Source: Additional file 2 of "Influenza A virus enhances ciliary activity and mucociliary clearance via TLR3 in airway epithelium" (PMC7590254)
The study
The authors keep pieces of mouse trachea in short-term organ culture, expose them to influenza A virus or other reagents, and measure ciliary beating and the fluid flow that cilia drive over the tracheal surface. They compare wild-type mice with mice lacking Toll-like receptor 3.

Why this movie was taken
It is the infected member of a pair; Additional file 1 is the uninfected control. Wild-type BALB/c trachea was cultured with influenza A virus (H3N2) for 1 h, then placed luminal face down in medium containing 0.2-µm red fluorescent polystyrene beads and 0.5% methylcellulose, which raises viscosity and steadies bead movement. Beads were viewed from below at room temperature with an inverted fluorescence microscope (×20 objective). Single panel, shown in greyscale: bright spots are beads, which serve as flow tracers; cilia are not labelled. Printed scale bar 80 µm, with a grey-scale bar at the right edge. There is no printed clock, and the frame interval of this file is not stated.

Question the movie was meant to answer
How do the beads move over the tracheal surface after 1 h with the virus, in what direction and how fast, compared with the uninfected control?

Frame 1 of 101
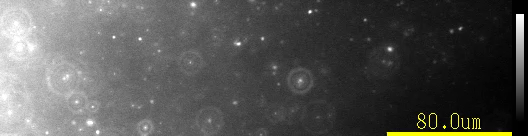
The system is the mucociliary surface of the mouse trachea. Multiciliated cells, set among secretory cells, each carry a few hundred motile cilia. Axonemal dynein, burning ATP, bends each cilium through a stiff forward stroke and a folded recovery stroke. Because planar polarity aligns the strokes, neighbouring cells together drive fluid in one direction, toward the larynx in the living airway.

The experiment asks whether an hour with influenza A alters that pumping. The virus binds sialic acids on the epithelium and enters through endosomes, but a full replication cycle typically takes many hours, so widespread loss of ciliated cells is unlikely yet. An early change would more plausibly come from host signalling, such as ATP release, calcium or TLR3 sensing of viral RNA, any of which might adjust the beat.

The cilia are unlabelled, so the beads must report their work. Compact spots lie near focus and ringed ones above or below it, so the tracers sample several depths in the viscous fluid under the epithelium, and depth may affect their speed. Beads are dispersed, with brighter haze toward one side, perhaps from out-of-focus beads or tissue. The spots show no obvious streaks, but one frame cannot establish flow, its direction or an effect of virus.

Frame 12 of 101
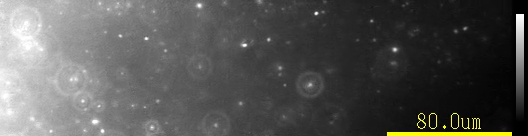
The tracheal cilia are probably driving a coherent current: almost every trackable bead travels the same way, away from the hazier side, with no visible reversal or swirl. Diffusion would scatter 0.2-µm beads at random, especially in methylcellulose. Their advance is smooth, as expected if the viscous fluid averages many power and recovery strokes into net transport, though this sampling could miss back-and-forth motion within a beat.

One compact bead stays exactly where it was while its neighbours drift past, so it is probably stuck to tissue or mucus. It acts as a fixed mark: the fluid is moving, not the stage or the whole tissue.

Most compact beads advanced about 3–4.5 µm, while several broad-ringed ones moved about 5–7 µm, some also veering sideways. The fluid is therefore shearing between depths. The faster beads may lie nearer the ciliary tips, but the rings do not show which side of focus they occupy.

Pumping thus appears to continue after an hour with virus, although background flow in the dish could contribute. Without the frame interval or the control, neither absolute speed nor stimulation or slowing can be judged.

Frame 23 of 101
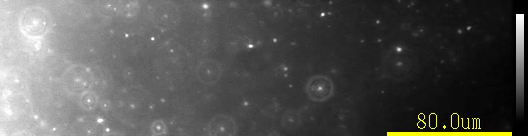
The ciliated epithelium appears to be sustaining its pumping without pause: tracers advance in the same direction, in even steps, and most compact beads cover about 3.5–4 µm, as in the previous interval. This steadiness argues against pumping failing or surging here, and random diffusion would not keep the beads so aligned.

The fluid is still shearing. Broad-ringed beads mostly travel about 5–7 µm, and one visibly gains on a sharper neighbour beside it. Two of these fast beads also veer 20–30° sideways while nearby compact beads go nearly straight, so flow direction as well as speed differs between layers. Differently oriented ciliary patches could cause this, or fluid recirculating between tissue and dish. Compact beads on the dim side cover only about 2.6 µm, so transport also varies along the surface, perhaps through uneven ciliation or a changing tissue-to-glass gap.

None of this yet identifies a viral effect.

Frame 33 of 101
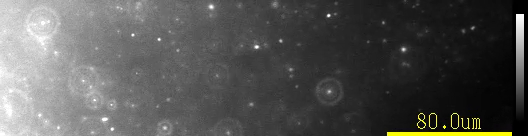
The ciliated surface keeps up its one-way transport: mid-field compact beads advance nearly another 4 µm, in steps that stay even throughout. This interval is slightly shorter than the last, so their speed is steady, with no sign of pumping failing at this early stage of exposure.

The layers also continue to slide past one another. Broad-ringed beads cover about 5–6.5 µm, and one closes by roughly 2 µm on a sharp bead just ahead of it.

Slow transport is not confined to the dim side. Compact beads in one corner of the hazy side cover only about 2.5–3 µm and tilt some 20–30° sideways, opposite to the veering ringed beads. Other slow compact beads nearer the opposite long edge of the hazy side (about 2.5–3.5 µm) lean the same way by roughly 10–25°. The slow fluid entering this field therefore probably has a direction of its own, set perhaps by a differently oriented ciliary patch, by bead depth or by the tissue edge. Such patchiness is normal in mouse trachea, where ciliated cells are interspersed with secretory cells, so it need not reflect the virus.

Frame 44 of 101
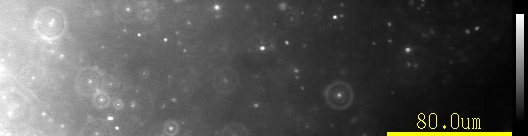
The ciliary current continues without pausing: most mid-field compact beads again advance about 4 µm in even steps. Pumping therefore shows no progressive loss over these frames, although room temperature and viscous medium set its absolute pace as well as any virus.

The flow crosses itself on the hazy side. One bead near one long edge veers about 30° inward at just over 4 µm, but slower beads around it (about 2.5–4 µm) lean roughly 10° outward, in the same sense as the slow beads near the opposite edge (2.5–3 µm, about 20°). In the upstream region the faster beads generally lean one way and the slower ones the other. That is the pattern of stacked layers moving in different directions rather than of fluid funnelling into one stream. Ciliary patches of different orientation could cause it, as could fluid turning within the tissue-to-glass gap.

Shear persists, with two broad-ringed beads covering about 6.5–7 µm at 20–30° to the main direction. However, another broad-ringed bead moves only about 4 µm, so blur alone does not mark the fast layer; it may lie on the other side of focus or over weaker pumping.

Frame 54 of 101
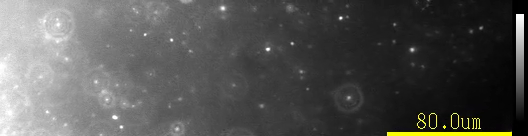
The ciliary current is essentially unchanged: mid-field compact beads advance about 3.8 µm in even steps over a slightly shorter interval, so pumping shows neither progressive failure nor acceleration more than halfway through the recording. Neighbouring compact beads keep nearly fixed spacing, suggesting that the viscous fluid carries them as one layer and smooths over differences between individual ciliated cells.

The layered flow also persists. Two broad-ringed beads travel about 6 µm and veer roughly 15–30° sideways, while several ringed beads on the hazy side move only about 4 µm. That supports the earlier caution that rings alone do not identify the fast layer. Near the slow corner and on the dim side, beads still cover just 2.5–3 µm, so these look like stable spatial differences, probably from uneven ciliation, bead depth or gap geometry, rather than a spreading viral effect.

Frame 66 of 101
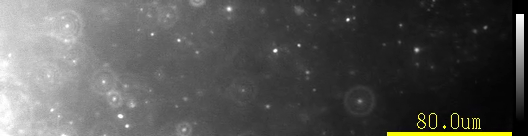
The cilia are probably still driving a steady current two-thirds of the way through the recording. Most mid-field compact beads advance about 4–5 µm, slightly farther than before, but the interval is also longer, so their speed per frame is unchanged. In viscous fluid at this scale inertia is negligible and beads cannot coast, so continued motion needs a continuing drive: most simply sustained dynein-powered beating, though residual dish flow is not excluded.

The fast layer also persists: two broad-ringed beads cover about 7 µm at 15–30° to the main direction. The ring of the brighter one has widened slowly, from about 15 µm across at the start to about 17 µm now, so this bead is probably moving away from focus as it travels; it has kept its speed so far. Compact beads on the dim side still cover only 2.5–3 µm, a deficit that keeps its place. This interval shows no emerging ciliary failure or stimulation; a constant viral effect would need the control to reveal it.

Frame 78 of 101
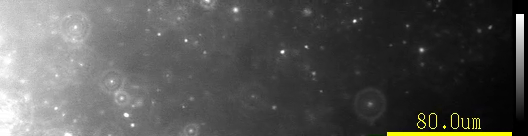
The cilia probably keep driving the same current: over an interval as long as the last, most mid-field compact beads again advance about 4–5 µm in even steps. This like-for-like comparison shows neither loss nor recruitment of pumping. In other mouse tracheas ATP raises beat frequency and particle speed within minutes [PMC2654158], but no such shift appears in the transport here. The length of this recording is unknown, and a response already complete before it began would be invisible.

Shear also persists. Two fast ringed beads travel about 7–7.5 µm at roughly 15–30° to the main direction, and on the hazy side a ringed bead gains about 1 µm on the compact bead just ahead of it. One of the fast beads has grown fainter, and the ring of the other continues to widen, so both may be drifting slowly out of focus and therefore changing depth. Dim-side beads still lag at just under 3 µm, consistent with a stable local difference rather than a spreading viral effect.

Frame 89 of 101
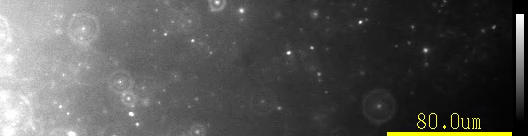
The ciliary current is probably still unchanged near the end of the recording. Mid-field compact beads advance about 4 µm in even steps over an interval one frame shorter than the last, so their speed per frame holds. A broad-ringed bead also enters from the upstream, hazier side, so fluid is being fed in from beyond the field rather than only stirred within it.

This steady transport cannot reveal how the cilia are behaving individually. Flow depends on beat frequency, stroke amplitude, coordination and the fraction of cells beating, so changes in one could offset another.

The layers keep sliding. Fast ringed beads travel about 6–7 µm, one of them veering roughly 30° and remaining faint, while one hazy-side ringed bead gains nearly 1 µm on its ringed neighbour. On the hazy side, slow beads still lean some 20–30° one way while faster ones lean up to about 25° the other, and dim-side beads lag at about 2.5 µm. Beads that have moved from the slow corner toward mid-field now lean less, so the tilt belongs to the place rather than to the beads. These persistent differences point to stable flow geometry rather than a developing viral effect.

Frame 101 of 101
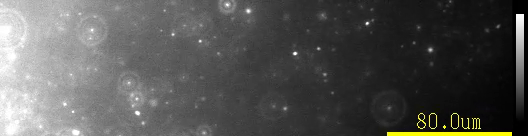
The ciliated epithelium probably sustains its pumping to the end of the recording. Mid-field compact beads advance about 4–5 µm, matching earlier intervals of the same length, so transport stays near 0.37 µm per frame, without arrest or surge.

The viscous layers still shear. A faint ringed bead covers about 7.5 µm at roughly 20° to the main direction and gains nearly 3 µm on the compact bead ahead of it, while dim-side beads move only about 3 µm. The brighter fast bead, now nearing that slow side with its ring about 20 µm across, has slowed to about 6.5 µm and runs nearly straight, as expected if it is entering slower fluid. A large ringed bead also comes further in from upstream. No clearly visible bead travels backward, so any return flow lies outside the field or at depths not sampled.

Influenza exposure for 1 h has thus left directional transport intact here, assuming cilia drive most of it. That fits a period probably too short for widespread ciliated-cell loss, but cannot reveal a steady, TLR3-dependent change in beating. Testing that requires the frame interval, the uninfected control and TLR3-deficient tissue.

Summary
In tracheal epithelium, multiciliated cells bend their cilia with dynein, and planar polarity aligns the strokes so that neighbouring cells push fluid one way. Cilia are unlabelled here, so the beads report only their combined output, and times can be given only in frames.

From frame 1 to 101 the fluid travelled away from the hazy side without visible pause or reversal. A typical mid-field compact bead covered about 37 µm, near 0.37 µm per frame in every interval. Two broad-ringed beads covered about 60 µm at 10–30° off the main direction, and a few beads reached 0.7 µm per frame, so layers slid past each other. Dim-side beads covered only about 25 µm. One compact bead never moved while others drifted past, so this is fluid flow and not stage drift.

Because beads cannot coast in viscous fluid, something drove them continuously. Sustained ciliary beating is the likeliest source, although residual dish flow is not excluded. Pumping showed no progressive failure or stimulation during the recording.

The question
Largely answered per frame, not per second. After 1 h with virus, beads move steadily from the hazy side toward the dim side; comparing frames 1, 23, 54, 78 and 101 shows this. The median moving bead travels about 0.36 µm per frame. In the uninfected companion movie, with the same scale and number of frames, moving beads also share a main direction but travel only about 0.09 µm per frame. If both were recorded at the same rate, flow after virus is about four times faster. Bead jitter per frame is similar in the two, which weakly supports equal rates. The companion films of beating cilia agree in direction: one beat takes about 16 frames uninfected and 10.5 infected, so beating is about 1.5 times faster if those frame rates match.

This is one piece of tissue per condition, so it suggests early stimulation of ciliary pumping rather than proving it. Tissue orientation is unmarked, so the direction cannot be called laryngeal, and no TLR3-deficient tissue is shown here.

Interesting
1. Flow differs about fourfold between the bead movies but beat frequency only about 1.5-fold between the cilia movies. In other mouse tracheas the two rise nearly in proportion, both roughly doubling with serotonin [PMC2654158] and both rising about 1.4-fold with glycopyrronium [PMC9080152]. Beat frequency alone may therefore not explain the difference; stroke speed, amplitude, coordination, bead depth or a weakly ciliated control field could add to it. Low confidence. Measuring beat and bead speed in the same field, before and after virus, would test it.

2. One fast ringed bead's ring widened from about 15 to 20 µm while its speed fell from about 0.62 to 0.53 µm per frame and its path straightened. It was probably changing depth, although it was also nearing the slower side. Moderately sure. Calibrating ring size against focal height would map speed against distance from the cilia.

3. On the hazy side, slower beads lean one way and faster ones the other, and their paths cross. Layers may follow differently oriented ciliary patches, or fluid may turn within the gap. The pattern is clear; the cause is a guess. Bead tracking in z, with high-speed imaging of local stroke direction, would separate these.

